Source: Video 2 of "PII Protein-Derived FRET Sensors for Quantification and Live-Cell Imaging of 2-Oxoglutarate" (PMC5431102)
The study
The authors build FRET sensors for the metabolite 2-oxoglutarate (2-OG) from the cyanobacterial signalling protein PII, and test them in solution, on bacterial samples and in living human cells.

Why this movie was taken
It is the treated half of a pair; Video 1 is the control with 0 mM compound. Human U87-MG glioblastoma cells were transiently transfected with the sensor TC3-R9P (mCerulean donor, Venus acceptor). At time zero, 20 mM dimethyl-2-OG (dm2-OG), a cell-permeable compound that cells convert to 2-OG, is added to the medium. Single panel, confocal microscope, 40x objective, 405 nm excitation. Pseudocolour shows the ratio of FRET to CFP emission, from 1.8 (black/purple) through blue, green and yellow to 2.8 (red); this ratio changes when the sensor binds 2-OG. Colour is a ratio, not brightness of a single dye. One frame per minute, clock printed from -4 to 10 min, so the first frames are the baseline. Scale bar 20 µm.

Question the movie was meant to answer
Does the FRET/CFP ratio in living cells change after dm2-OG is added, and if so in which direction, how soon and where?

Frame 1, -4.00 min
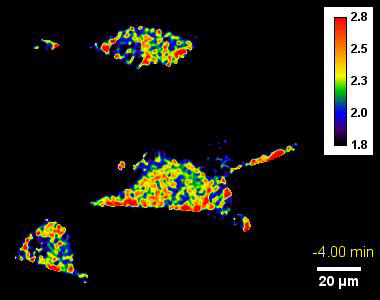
These are human U87-MG glioblastoma cells expressing TC3-R9P, a cyanobacterial PII protein linked to mCerulean and Venus, so each cell reports on its own 2-oxoglutarate. In human cells, 2-OG is made in the TCA cycle by isocitrate dehydrogenase and from glutamate by transaminases and glutamate dehydrogenase; it is consumed by 2-OG dehydrogenase and by dioxygenases that modify chromatin and HIF. PII senses it in cyanobacteria by binding it together with ATP and changing shape, and in the sensor that rearrangement alters energy transfer between the fluorophores. Charged 2-OG was long thought not to cross membranes, though many cell lines do take it up. dm2-OG is used to load cells faster; in other work one of its esters falls off spontaneously in medium, leaving a monomethyl form that also enters cells [PMC8361106], and esterases probably help finish the job.

Four minutes before addition, the cells are at rest. Three main cell bodies, one spindle-shaped and two broader and tapered, with a slender process near the largest, remain spread and attached. Their ratios are a mosaic from about 1.9 to above 2.7, high along one long margin of the largest cell and in the process, but low in its other thin margins. Since a small soluble metabolite should even out across cytosol within seconds, this patchiness is probably largely ratio noise where sensor signal is weak, not 2-OG compartments. The useful baseline is each cell's average: about 2.2 in the two smaller cells and 2.3 in the largest.

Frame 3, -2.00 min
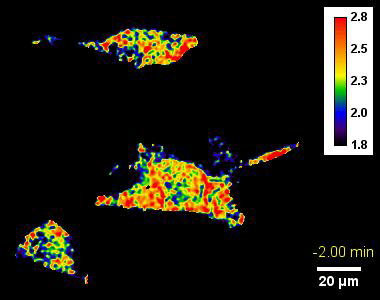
The cells are still unstimulated, yet their baseline is not flat. Over these two minutes the average FRET/CFP ratio climbs by about 0.1 in both the largest cell (2.30 to 2.39) and the spindle-shaped cell (2.25 to 2.35); the smallest gains only about 0.05, close to noise. dm2-OG cannot be the cause. A real shift in resting 2-OG, or in the ATP and ADP that PII also binds, is possible, but slow focus change or fluorophore photophysics under repeated 405 nm excitation is at least as likely. Any response after addition must therefore exceed or reverse this drift.

Most fine patches rearrange each minute, as expected of noise, but the coarse pattern persists in all three cells, so I would soften my earlier reading: some of it is stable. The largest cell keeps a lower-ratio zone inside, the spindle-shaped cell keeps one near its process, and the smallest has one about 7 µm across, clear in the first two frames and partly filled in now. These may mark nuclei or organelle-rich regions, though nothing here identifies them. The largest cell's edges also shift slightly, probably through ordinary remodelling of its thin margins, while it stays spread and attached.

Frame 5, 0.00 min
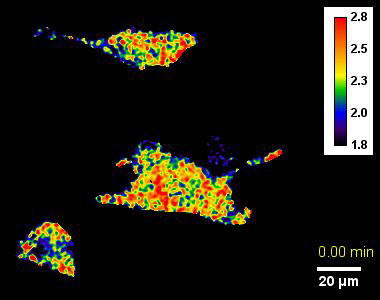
The cells reach the moment of dm2-OG addition with no clear change in sensor state. The largest cell's average FRET/CFP ratio stays near 2.4, so its earlier climb has levelled off. The spindle-shaped cell dips from 2.35 to 2.29 at -1 min and recovers, which sets the size of ordinary fluctuation, and the smallest stays near 2.2. In the paper's untreated control the one main cell also drifts up, by nearly 0.1 between -4 and 0 min, which makes an imaging or photophysical cause of the baseline climb more likely than a change in 2-OG. At time zero the ester has probably had little or no time to mix, enter and be cleaved, so this is effectively the last baseline.

The cells are motile, however. The largest cell spreads a broad lobe at the shoulder opposite the slender process, while the process tip draws back about 8 µm over two minutes. Actin-driven protrusion and actomyosin retraction are likely, although a focus shift could exaggerate both by revealing or hiding thin regions. Because this begins before addition, it is not a dm2-OG response. The lower-ratio zone inside the largest cell is less distinct, while the smallest cell's is clear again.

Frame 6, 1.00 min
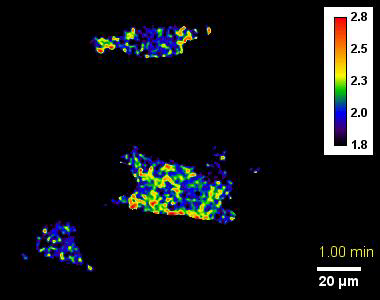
The sensor responds within a minute of dm2-OG addition, and its FRET/CFP ratio falls by nearly the same amount in all three cells: about 2.35 to 2.07 in the spindle-shaped cell, 2.40 to 2.14 in the largest and 2.23 to 2.00 in the smallest. The largest ends higher mainly because it started higher. The fall is four times the baseline fluctuation and opposes the earlier climb; in the untreated control the ratio changes by only about 0.05 over the same minute. The compound has probably entered and released 2-OG, which binds PII with ATP and shifts the fluorophores toward less energy transfer. Direction depends on construction: two-partner PII sensors lose FRET with 2-OG, while a single-protein Anabaena PII sensor gains it [PMC6315671].

Addition also disturbs the view or the cells: long processes vanish, the smallest cell's visible area drops by about a third, and the cells shift in different directions. The control cell also changes outline after mock addition, so handling, focus or contraction could cause this, but the control makes such disturbance an unlikely cause of the whole ratio drop. Acid is not excluded: ester hydrolysis acidifies weakly buffered medium [PMC8361106], and acid entering cells could dim Venus.

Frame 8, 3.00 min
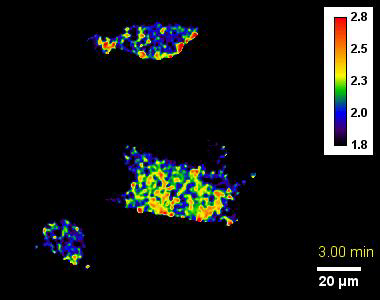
The cells keep their sensor in the lowered-FRET state, which supports a sustained rise in 2-OG over a passing disturbance at addition. The spindle-shaped cell averages about 2.09 and the smallest about 2.01, neither falling further, so the response was already complete in the first frame after addition. The sensor may be approaching saturation, or entry and cleavage may now be balanced by 2-OG consumption. The largest cell recovers slightly, from 2.14 to 2.20, still well below its baseline of about 2.4. Faster 2-OG use could explain this, but so could drift in focus. The untreated control stays near 2.25, its baseline.

The spindle-shaped cell's far tip stays near 2.5 while its interior is near 2.05. The tip was already higher than the interior before addition, and freely diffusing 2-OG could hardly sustain such a rim, so weak edge signal or local image misalignment is likelier; the smallest cell shows no such rim.

The smallest cell stays about 40% smaller in visible area than before addition, while the other two regain much of theirs. The long processes remain missing. The control cell also loses about a quarter of its visible area by 2 min and reshapes, so a response to the addition itself, or a focus change, explains this at least as well as dm2-OG does.

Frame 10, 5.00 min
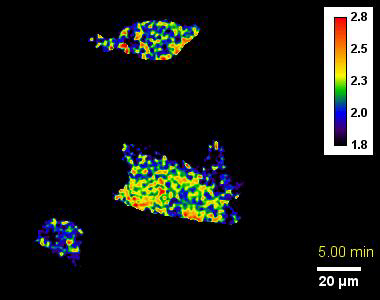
The cells hold the lowered-FRET state, consistent with 2-OG remaining high as supply keeps pace with consumption. The largest stays at 2.20 and the smallest near 2.04. The spindle-shaped cell edges up from about 2.09 to 2.16 as higher patches spread through its interior, but that is no larger than its baseline fluctuation, so falling 2-OG through TCA-cycle oxidation or transamination cannot be inferred from it.

Within the largest cell, the main body reads higher than the thin flank and shoulder projection, near 2.0. These thin regions were also lower than the main body before addition, so the pattern is an old one, probably set by weak signal there and not by a local 2-OG difference. The projection becomes more visible, and the largest and spindle-shaped cells are back to their pre-addition visible areas. Recovery of spread area or returning focus could explain this; progressive contraction does not fit these two cells. The smallest remains about 40% smaller, mostly because the side away from the largest cell has not come back into view, so lasting retraction remains possible there.

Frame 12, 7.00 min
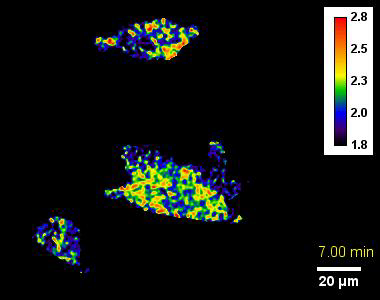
The cells hold a plateau in sensor state, with 2-OG probably kept raised by continuing entry and cleavage against consumption. The spindle-shaped cell does not continue its rise and sits near 2.13, the smallest near 2.05 and the largest near 2.19, none changing beyond noise. The largest cell's higher plateau looks stable, but it also had the highest ratio before addition, so a different resting ratio or background contribution accounts for it without needing a different balance of 2-OG supply and use.

The spindle-shaped cell's higher tip fades to about 2.2, while an oval low-ratio zone about 9 µm long shows near its process, roughly where one lay before addition. A zone that returns to the same place is more likely a fixed structure, perhaps the nucleus, than noise; nothing labels it.

The largest cell's tapered end reaches about 4 µm farther out than at 5 min, and fragments reappear beyond the smallest cell's taper. Renewed protrusion or returning focus could explain both; neither suggests progressive contraction.

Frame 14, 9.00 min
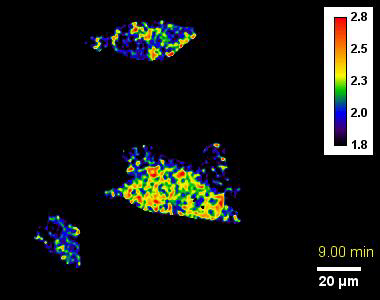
The cells still hold the response, and they do so together. The largest cell's sensor averages about 2.23 at 9 min against 2.19 to 2.20 at 7 and 8 min, a rise no larger than earlier fluctuations and far short of its baseline of about 2.4, although a few high patches make it look stronger. The spindle-shaped cell stays near 2.10, and the smallest returns to about 2.05 after reaching 2.09 at 8 min. Nothing here shows 2-OG being used up faster than it is supplied. In the untreated control the ratio has risen by about 0.1 from 3 min to 2.35, so lack of upward movement here is itself consistent with 2-OG staying high.

The spindle-shaped cell keeps the oval low-ratio zone near its process, about 9 µm long and partly rimmed by higher values. It could be the nucleus, and the control cell has a similar hollow, but weak sensor signal there is equally possible. The smallest cell becomes patchy, with a dark hollow on the side away from the largest cell. Its visible area is within the range seen since addition, so thinning or retraction is not needed to explain this.

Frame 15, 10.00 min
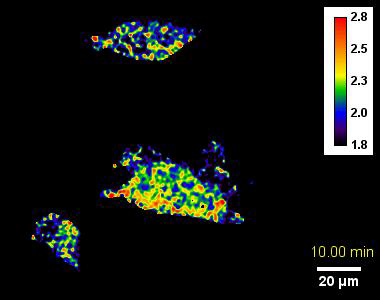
The cells end the recording still in the lowered-FRET state, so 2-OG probably remains above its starting level ten minutes after dm2-OG addition. The spindle-shaped cell averages about 2.11 and the largest about 2.19, each 0.17 to 0.19 below its own baseline mean. The smallest rises to about 2.13, only 0.09 below its baseline, mainly in the half nearer the largest cell. It has crept up by about 0.01 per minute since 2 min, so some 2-OG may be being consumed there, but the untreated control creeps up slightly faster, so general sensor or imaging drift is a sufficient explanation.

The smallest cell's other half stays dark and hollow, and its visible area is still about 40% below the value before addition. The largest cell's tapered end extends about 2 µm more and is now about 6 µm beyond its position at 2 min, close to where it was before addition. The slender process and the spindle-shaped cell's long tail have not returned.

Overall, the sensor's fall is early, shared and similar in size between cells. The control cell, imaged in the same way, shows no fall and ends about 0.1 above its baseline, so mock addition alone does not explain it. Acidification by the ester remains open.

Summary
U87-MG cells make 2-OG mainly in the TCA cycle and from glutamate, and consume it through 2-OG dehydrogenase, transamination and dioxygenases. TC3-R9P reports the balance: PII binds 2-OG with ATP and changes shape, altering energy transfer from mCerulean to Venus. dm2-OG enters cells and is cleaved, partly spontaneously in medium [PMC8361106] and probably also by esterases, adding to the pool.

From -4 to 0 min the resting sensor is not flat: the largest cell climbs from about 2.30 to 2.40 and the spindle-shaped cell from 2.25 to 2.35; the untreated control drifts similarly. By 1 min after addition the ratio falls by about 0.23 to 0.28 in all three cells, to 2.00-2.07 in the two smaller ones and 2.14 in the largest. The largest then settles near 2.20 and the spindle-shaped cell near 2.1 to 2.15, while the smallest creeps up to about 2.13 by 10 min. This fits supply of 2-OG balancing its use, or a sensor near saturation. The cells stay attached while their thin processes and margins change.

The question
Yes, the FRET/CFP ratio changes: it falls, within the first one-minute interval, and stays lowered to 10 min. The fall is spread through the cell bodies, with no visible wave or starting point, and is similar in all three cells. Comparing 0 min with 1 and 3 min shows it best; 7 and 10 min show it lasting. The control changes by only about 0.05 after mock addition and ends about 0.1 above its baseline, so the fall needs dm2-OG. That it reports 2-OG alone is less certain, because acid from the ester could also lower the ratio. Pixel noise hides subcellular differences, the display stops at 1.8 and so understates the lowest ratios, and each condition is one recording with only one main cell in the control.

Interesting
First, the cells respond alike although their resting ratios differ. The largest keeps the highest ratio after addition because it began highest. Its resting 2-OG may be lower, or its background or sensor level may differ; the movie cannot say. Many cells could be measured, then calibrated at zero and saturating 2-OG and compared for sensor level.

Second, the response is complete in the first frame after addition. Supply may match consumption, or the sensor may saturate; I am fairly sure of the plateau only. Hydrolysis of dm2-OG at 1 mM acidified weakly buffered medium by about 0.5 pH unit in other work [PMC8361106], and 20 mM was used here. A sensor unable to bind 2-OG would test how much of the drop is pH; in Anabaena such a mutant PII sensor did not respond to dm2-OG [PMC6315671], but that sensor's ratio rises. Faster imaging, a dose series, washout and 2-OG dehydrogenase inhibition would separate the rest.

Third, long processes disappear and outlines change at addition. The largest and spindle-shaped cells regain their visible area by about 5 min, and the largest slowly re-extends its tapered end, but the smallest stays about 40% smaller. The control cell also shrinks in outline by about a quarter within 2 min and then recovers, so addition itself, through handling, flow or focus, is the likelier trigger; an osmotic effect of 20 mM solute is not needed. The smallest cell's lasting loss could still be retraction. Z-stacks with a membrane dye would test it.

